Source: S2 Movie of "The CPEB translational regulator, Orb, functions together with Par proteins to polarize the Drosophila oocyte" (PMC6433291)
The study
The authors reduce the activity of orb, which encodes a germline CPEB regulator of mRNA translation, in Drosophila ovaries and examine the microtubule and actin cytoskeleton of the oocyte during mid-oogenesis.

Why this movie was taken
It is one of three live recordings of oocyte cytoplasm; the others are an orb-mel/+ control and a second example of this genotype. Shown here is a young stage 9 egg chamber from a patronin-YFP/+; orb-mel/orb-343 female (a hypomorphic orb allele over a null). Green is endogenously tagged Patronin-YFP, a protein that binds microtubule minus ends; it is expressed in both the oocyte and the somatic follicle cells. Chambers were imaged live in halocarbon oil on a confocal microscope. Single panel, no labels; parts of other egg chambers appear at the edges. That the brighter green, granular region at the left is the oocyte is inferred, not labelled. One frame every 5 s for at least 2 min, played at 30 frames per second. No clock or scale bar is visible.

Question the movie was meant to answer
How does the cytoplasm move in the oocyte of this genotype at this stage, in speed and in direction?

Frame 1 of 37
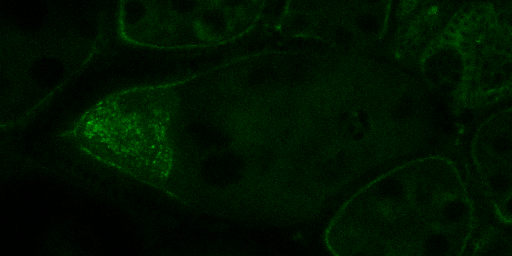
This egg chamber pairs one oocyte, at the posterior, with large nurse cells that feed it, all wrapped in follicle epithelium. Patronin-YFP marks microtubule minus ends. It outlines the follicle layer as a thin line, probably the apical surfaces where epithelial minus ends gather, and it is far richer in the oocyte than in the dim nurse cells with their dark nuclei.

In wild-type stage 9 oocytes, Patronin and Shot anchor minus ends along the anterior and lateral cortex [PMC4943857], giving a weak bias of plus ends toward the posterior that helps localise oskar mRNA. Kinesin-1 moving on these microtubules stirs the cytoplasm only slowly and without common direction, because an actin mesh built by Capu and Spire restrains it. Fast, ordered streaming normally waits until about stage 10B, when the mesh is dismantled [PMC2034408]. Reducing Orb, a translational regulator, tests whether that restraint and polarity depend on it.

Here granules fill much of the oocyte interior, densest near the posterior pole, with others along the nurse-cell border. Some may be Patronin carried on moving cytoplasm, and autofluorescent yolk could contribute. A smoother anterior corner lacks granules but is about twice as bright as the adjoining nurse-cell cytoplasm and nuclei, so it is probably granule-poor oocyte cytoplasm rather than a nucleus. One frame cannot reveal flow; the granules will serve as tracers for its speed and direction.

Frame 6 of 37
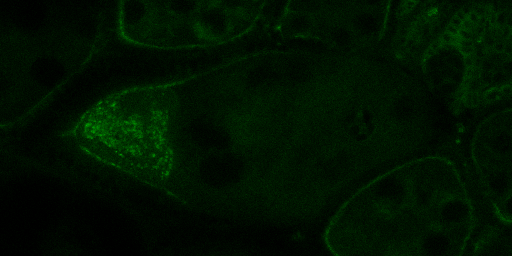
The oocyte is streaming its cytoplasm in one direction, while the follicle layer and nurse-cell nuclei stay in place, so the motion is internal rather than drift of the chamber. The granules beside the nurse cells move together along that border, from the smooth anterior corner toward the opposite lateral cortex. They advance about 5% of the oocyte's length in these 25 s, or about 12% per minute. The central mass follows the same way at roughly a third of that speed, and the posterior concentration only creeps toward the pole, so the oocyte is being sheared from front to back.

Individual granules can be followed from one 5 s frame to the next. The band beside the nurse cells also broadens near the corner, and a granule-poor cleft sharpens between this fast band and the slower central mass, as sliding past each other could produce.

Kinesin-1 hauling cargo along microtubules, dragging fluid with it, probably drives the flow. Wild-type stage 9 motion is described as slow and uncoordinated [PMC2034408], so a shared direction is already unusual. No return flow is visible in this section.

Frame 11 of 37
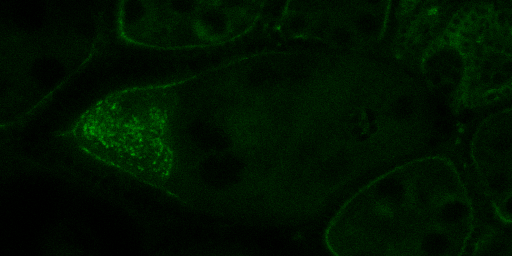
Over these 25 s the oocyte keeps streaming the same way. The granules beside the nurse cells still travel from the smooth corner's side toward the opposite lateral cortex at about 12% of the oocyte's length per minute. The outline of the band changes little because new granules appear at its corner-side edge while others fade as they near the far cortex. A steady density pattern therefore conceals a moving cytoplasm. The granules that appear and fade probably enter and leave the optical section, which would let the flow close in depth.

Speed depends strongly on position. The central mass has picked up to about half the speed of the band. A bright cluster close to the lateral cortex, between the corner and the posterior pole, moves inward only slowly, and the posterior concentration still creeps. A granule in the fast band can be followed through the whole interval along a nearly straight path.

This persistence argues against short, differently directed runs as the main motion. Kinesin pulling on a population of similarly oriented microtubules would give it, with the slower posterior dragged or restrained, but the movie does not show the microtubules.

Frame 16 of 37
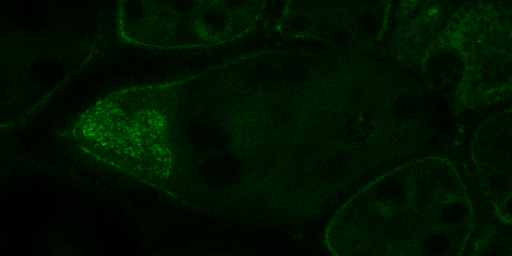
The oocyte's stream now carries granules into territory that had been nearly empty. Over these 25 s the cleft between the anterior band and the central mass fills, leaving a shallow notch facing the smooth corner. Granules appear at the corner-side edge of the band, probably arriving from above or below the section, and move on toward the opposite lateral cortex with the rest. The filling builds over several frames and the follicle layer does not shift, so a drift of the chamber does not explain it.

The band moves at about 10% of the oocyte's length per minute, a little slower than before, and the central mass at about 6%. The difference between them is shrinking, so a larger part of the cytoplasm now moves together.

The cluster near the lateral cortex, which lagged, loses its brightness while it moves slowly inward and blends with its neighbours, so it was in slow cytoplasm rather than firmly anchored. The corner stays granule-poor. Granules move away from its edge rather than into it, which is enough to keep it clear without any excluding structure.

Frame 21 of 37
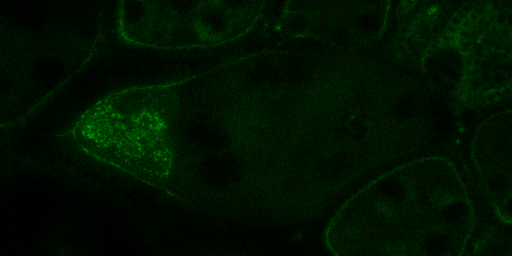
The oocyte's granules continue to advance together, away from the smooth corner and toward the opposite lateral cortex, and the flow is spreading through the cell. The band beside the nurse cells and the central mass now move at similar speeds, about 9% and 8% of the oocyte's length per minute, while the posterior remains slow.

Beside the nurse cells an anterior lobe rounds up at the corner's edge and then keeps its outline while granules pass through it. A granule-poor gap widens between the lobe and the posterior-lateral cluster. It lies nearer the posterior than the cleft that filled earlier, so this is smooth cytoplasm drawn inward rather than a reversal of that filling. A second gap opens along the nurse-cell border, between the lobe and the granule-rich patch farthest from the corner. It moves along with the stream, as an empty parcel of cytoplasm would.

Granule-rich and granule-poor parcels thus travel in the same direction. Such bulk movement fits cytoplasm dragged by many kinesin motors better than separate cargo runs. There is still no return stream in this section.

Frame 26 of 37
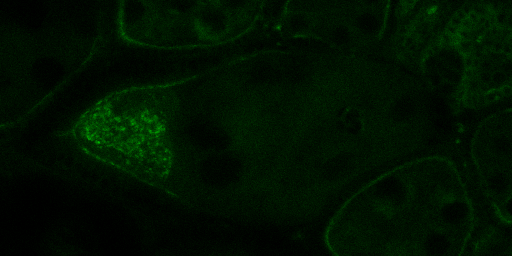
The oocyte keeps streaming, and over these 25 s the clearest result lies along the nurse-cell border. Granules moving away from the lobe catch up behind the empty parcel and occupy the gap, so the central mass becomes nearly continuous with the patch farthest from the smooth corner. That patch hardly moves, so the stream slows and piles up against a stagnant anterior-lateral corner.

The anterior cytoplasm does slide along the border, at about 9% of the oocyte's length per minute, and the central mass keeps pace at about 8%. The lobe beside the corner keeps its place only as an outline, because granules join it and leave it. Near the far side the flow bends slightly toward the anterior.

A granule-poor strip remains next to the lateral cortex opposite the corner, and the few tracers at its edge move slowly. With so little to follow, a stream in the strip cannot be excluded, and neither can a return path outside the section.

Kinesin-driven flow remains the likely cause. Granules stay recognisable over several 5 s steps, so the sampling is adequate for the movement seen here.

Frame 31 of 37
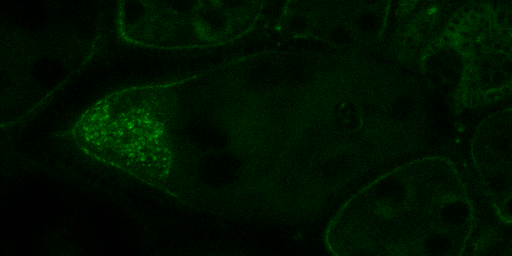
The oocyte's stream changes its path: in the half nearest the smooth corner, granules now move obliquely, toward the posterior as well as toward the opposite lateral cortex. Over these 25 s the anterior lobe loses its compact bright clusters as they are carried along this slanting course. The granules extend along the corner's edge toward the posterior mass and the cleft shrinks to a small notch. Deeper in, the flow still runs toward the far cortex and bends slightly toward the anterior, so the visible path is now an arc.

The central mass, at about 9% of the oocyte's length per minute, has caught up with the band beside the nurse cells. The posterior concentration stands out less, which may reflect slow exchange of granules there or their movement out of the section.

The apparent dispersal is therefore largely transport by an ordered flow. A reorienting flow would follow if the microtubules that guide kinesin were themselves bent or carried by the fluid, as proposed for streaming oocytes, but nothing here reports microtubules. The smooth corner stays nearly free of granules.

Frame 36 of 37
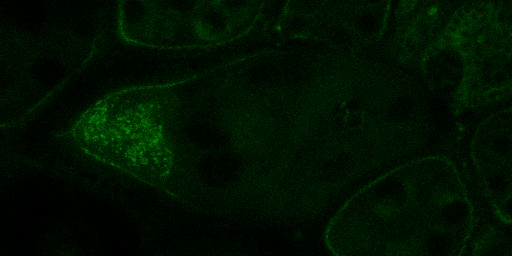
The oocyte keeps up its slanting stream while new granules appear in the cytoplasm beside the smooth anterior corner. From about the third frame of this interval, small scattered granules show beyond the top of the lobe and between the lobe and the posterior-lateral cluster, while the corner's core stays nearly empty. Nearby flow runs away from the corner, so these granules were probably not pushed outward from the mass. They more likely rose into the section and are beginning to join the stream, although the faint ones move too little to settle it.

The central mass is now the faster part, at about 11% of the oocyte's length per minute, against 9% beside the nurse cells. Granules near the corner head toward the posterior and the opposite cortex, while those farther along curve slightly back toward the anterior. The posterior-lateral cluster and posterior concentration creep the same way at about half that speed or less.

Over nearly 3 min this direction has bent but never reversed. Persistent, cell-wide flow of this kind resembles the premature streaming of oocytes lacking the actin mesh [PMC2034408], though the mesh is not visible here and no complete circuit lies in this section.

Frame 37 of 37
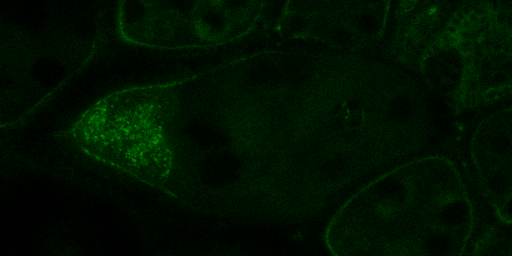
The oocyte is still streaming as the recording ends. In this 5 s step granules in the anterior lobe and central mass shift together by a little under 1% of the oocyte's length, again away from the smooth corner and obliquely toward the posterior and the opposite lateral cortex. The posterior moves less, and the follicle layer keeps its place. No new region fills or empties, because one step is short compared with the size of these parcels.

Most granules remain recognisable next to the same neighbours, so the flow is coherent and slow enough for this sampling to follow. In other studies, wild-type stage 9 cytoplasm drifts at about 20 nm/s in the plane of section and rises several-fold when the actin mesh is missing [PMC5688094]. If this oocyte is about 50 µm long, which is a guess, its anterior and central cytoplasm moves near 80 to 100 nm/s. That would be faster than wild type and would fit weaker restraint on kinesin, but the missing scale keeps the comparison rough.

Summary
The oocyte sits at the posterior of the chamber, bordering the nurse cells, within follicle epithelium. Patronin-YFP marks minus-end-rich structures, and granules in the oocyte, which probably include autofluorescent yolk, trace cytoplasmic motion. Kinesin-1 on microtubules probably drives that motion, normally restrained at stage 9 by an actin mesh.

Over 180 s the oocyte's cytoplasm streamed persistently while the follicle layer and large nurse-cell nuclei stayed in place. At first the band beside the nurse cells moved fastest, from a smooth anterior corner toward the opposite lateral cortex, past a slower central mass and a creeping posterior. The cleft between band and centre filled by 75 s with granules carried from the corner's edge. Granule-poor parcels then travelled along too: a gap opened along the nurse-cell border by 100 s and had largely closed by 125 s. From about 125 s the flow near the corner slanted toward the posterior, the centre caught up with the band, and the posterior concentration weakened. By 175 s new granules appeared at the corner's margin.

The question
On direction, the movie shows ordered flow. It crosses the anterior and central oocyte from one lateral side toward the other, later bending into an arc, and never reverses. No return stream is visible in this section, so the circuit may close in depth.

On speed, the band moved at 12% of the oocyte's length per minute, falling to about 9%, while the centre rose from 4% to about 11% and the posterior stayed near 4%. There is no scale bar; for a guessed length of 50 µm, 10% per minute is about 80 nm/s. Averaged over all granules, the typical speed was about 6% per minute here, about 1.5% in the orb-mel/+ control, where many granules barely moved and motion was confined to patches, and about 14% in the second orb-mel/orb-343 example, which circulated as a clear vortex. The control oocyte is larger and there is one per movie, so the exact ratios are uncertain. Still, both mutants stream faster and over more of the cell than the control. This fits premature streaming after loss of the actin mesh [PMC2034408], but the mesh is not imaged here.

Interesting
1. The control shows a distinct Patronin line along parts of the oocyte's border with the nurse cells, and this oocyte shows none at the granule-free corner. Minus ends may be poorly anchored there. Posterior granule enrichment is not evidence for this, because the control has it too. Confidence is low, since settings, depth and age may differ. Image with Shot and a plus-end marker at matched depth.

2. Granules appear beside the smooth corner and fade near the opposite cortex. The corner is about twice as bright as adjoining nurse-cell cytoplasm, unlike the dark oocyte nucleus of the control, so it is probably granule-poor cytoplasm where flow enters the section. Confidence is moderate for cytoplasm and low for flow in depth. Test with fast z-stacks and a nuclear-envelope marker.

3. A dark, lobed, ring-like structure within the nurse cells shifts by more than a tenth of the oocyte's length and gains bright rims, while nearby nuclei hold still. It may be a moving organelle or vacuole, or a nurse nucleus being displaced. Confidence is low. Test with membrane and nuclear markers, and with colchicine.

